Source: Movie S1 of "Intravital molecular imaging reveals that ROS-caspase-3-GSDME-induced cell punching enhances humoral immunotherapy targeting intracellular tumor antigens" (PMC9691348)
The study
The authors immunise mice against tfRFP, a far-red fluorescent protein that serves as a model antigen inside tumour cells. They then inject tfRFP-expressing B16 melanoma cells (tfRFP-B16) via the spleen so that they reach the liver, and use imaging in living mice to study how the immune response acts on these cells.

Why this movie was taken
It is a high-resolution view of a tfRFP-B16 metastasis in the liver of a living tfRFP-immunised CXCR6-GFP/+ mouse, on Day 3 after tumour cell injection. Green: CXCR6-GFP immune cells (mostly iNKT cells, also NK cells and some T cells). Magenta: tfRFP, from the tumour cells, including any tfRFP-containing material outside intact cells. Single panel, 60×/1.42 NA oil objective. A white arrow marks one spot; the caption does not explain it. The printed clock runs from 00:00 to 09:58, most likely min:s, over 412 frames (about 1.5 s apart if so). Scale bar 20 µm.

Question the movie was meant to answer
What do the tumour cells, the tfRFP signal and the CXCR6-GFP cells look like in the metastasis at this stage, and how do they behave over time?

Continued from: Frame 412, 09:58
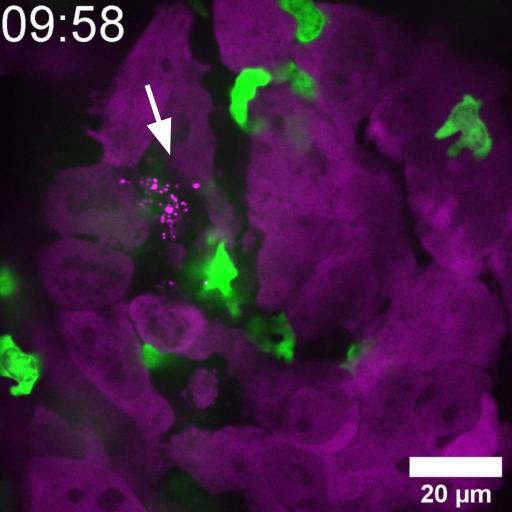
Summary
In this immunised liver, tfRFP-B16 tumour cells form a dense metastasis with CXCR6-GFP lymphocytes lodged in its clefts. Primed T cells and antibodies could act on these cells, but neither is identified. One tumour cell at the edge, next to the arrowed zone, divides. At 00:00 it is two joined lobes with chromosome bars about 14 µm apart; the neck between them narrows steadily from about 14.5 µm to 12 µm at 02:35, 9 µm at 04:42 and 3 µm by 08:02, and a cleft still separates the daughters at 09:58.

The lymphocytes meanwhile extend and withdraw processes, probably by actomyosin remodelling, with little net travel. One process of about 12 µm retracts by 01:29, and a cell spreads beside the arrowed zone at 06:46, then recedes by 08:02. Remodelling is slow in the still stretches after 09:27. tfRFP puncta occupy a zone without diffuse tfRFP and keep much the same arrangement throughout. Tumour cells keep diffuse tfRFP, and none visibly ruptures. Repeated focal shifts, especially after 08:49, explain many abrupt changes but not the furrow, whose width barely changes across most of the jumps.

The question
The movie answers this partly. It shows what is present: mostly intact tumour cells (00:00, 09:10, 09:58), clustered tfRFP puncta at the arrow, and irregular lymphocytes touching tumour cells. It also shows behaviour: a tumour cell completes most of cytokinesis, lymphocytes change shape more than position (02:35, 08:02), and puncta stay put. It does not show how the puncta formed, what holds them, or whether CXCR6-GFP cells take up tfRFP; the edge spot at 09:58 shows association at most. The study's companion movies show tumour cells in immunised livers breaking into small tfRFP-positive particles within the first hour, so these puncta are probably such microparticles or their remains. Tumour cells in non-immunised livers also shed some particles, so their presence alone does not report immunity. Ten minutes cannot exclude slower killing: in other work each transferred cytotoxic T cell killed only about 1.2 tumour cells per day in the liver (PMC7681101).

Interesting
1. A tumour cell divides on Day 3 close to lymphocytes and tfRFP debris, its neck closing by about 1.4 µm per minute. Growth therefore continues locally despite immunisation. I am confident of furrowing, but not that abscission is complete, because the daughters still touch. One division gives no rate; chromatin and membrane reporters in longer z-stacks, with non-immunised controls, would.

2. The outermost puncta stay about 16 µm apart from start to end. This excludes free flow, but stable cargo in one spread phagocyte and debris trapped between cells both fit. Macrophage membrane and lysosome labels would decide; Fc-receptor blockade would test antibody-driven uptake.

3. Allowing for about 6 µm of tissue drift, lymphocytes occupy many of the same clefts at 00:00 and 09:58, although others enter or leave the plane. In normal liver, iNKT cells crawl along sinusoids (PMC7527534), so this could mean antigen-driven arrest or confinement. I am moderately sure of low net travel, but not of every cell's identity. Drift-corrected z-stacks, calcium reporters and CD1d or MHC blockade would test the cause.

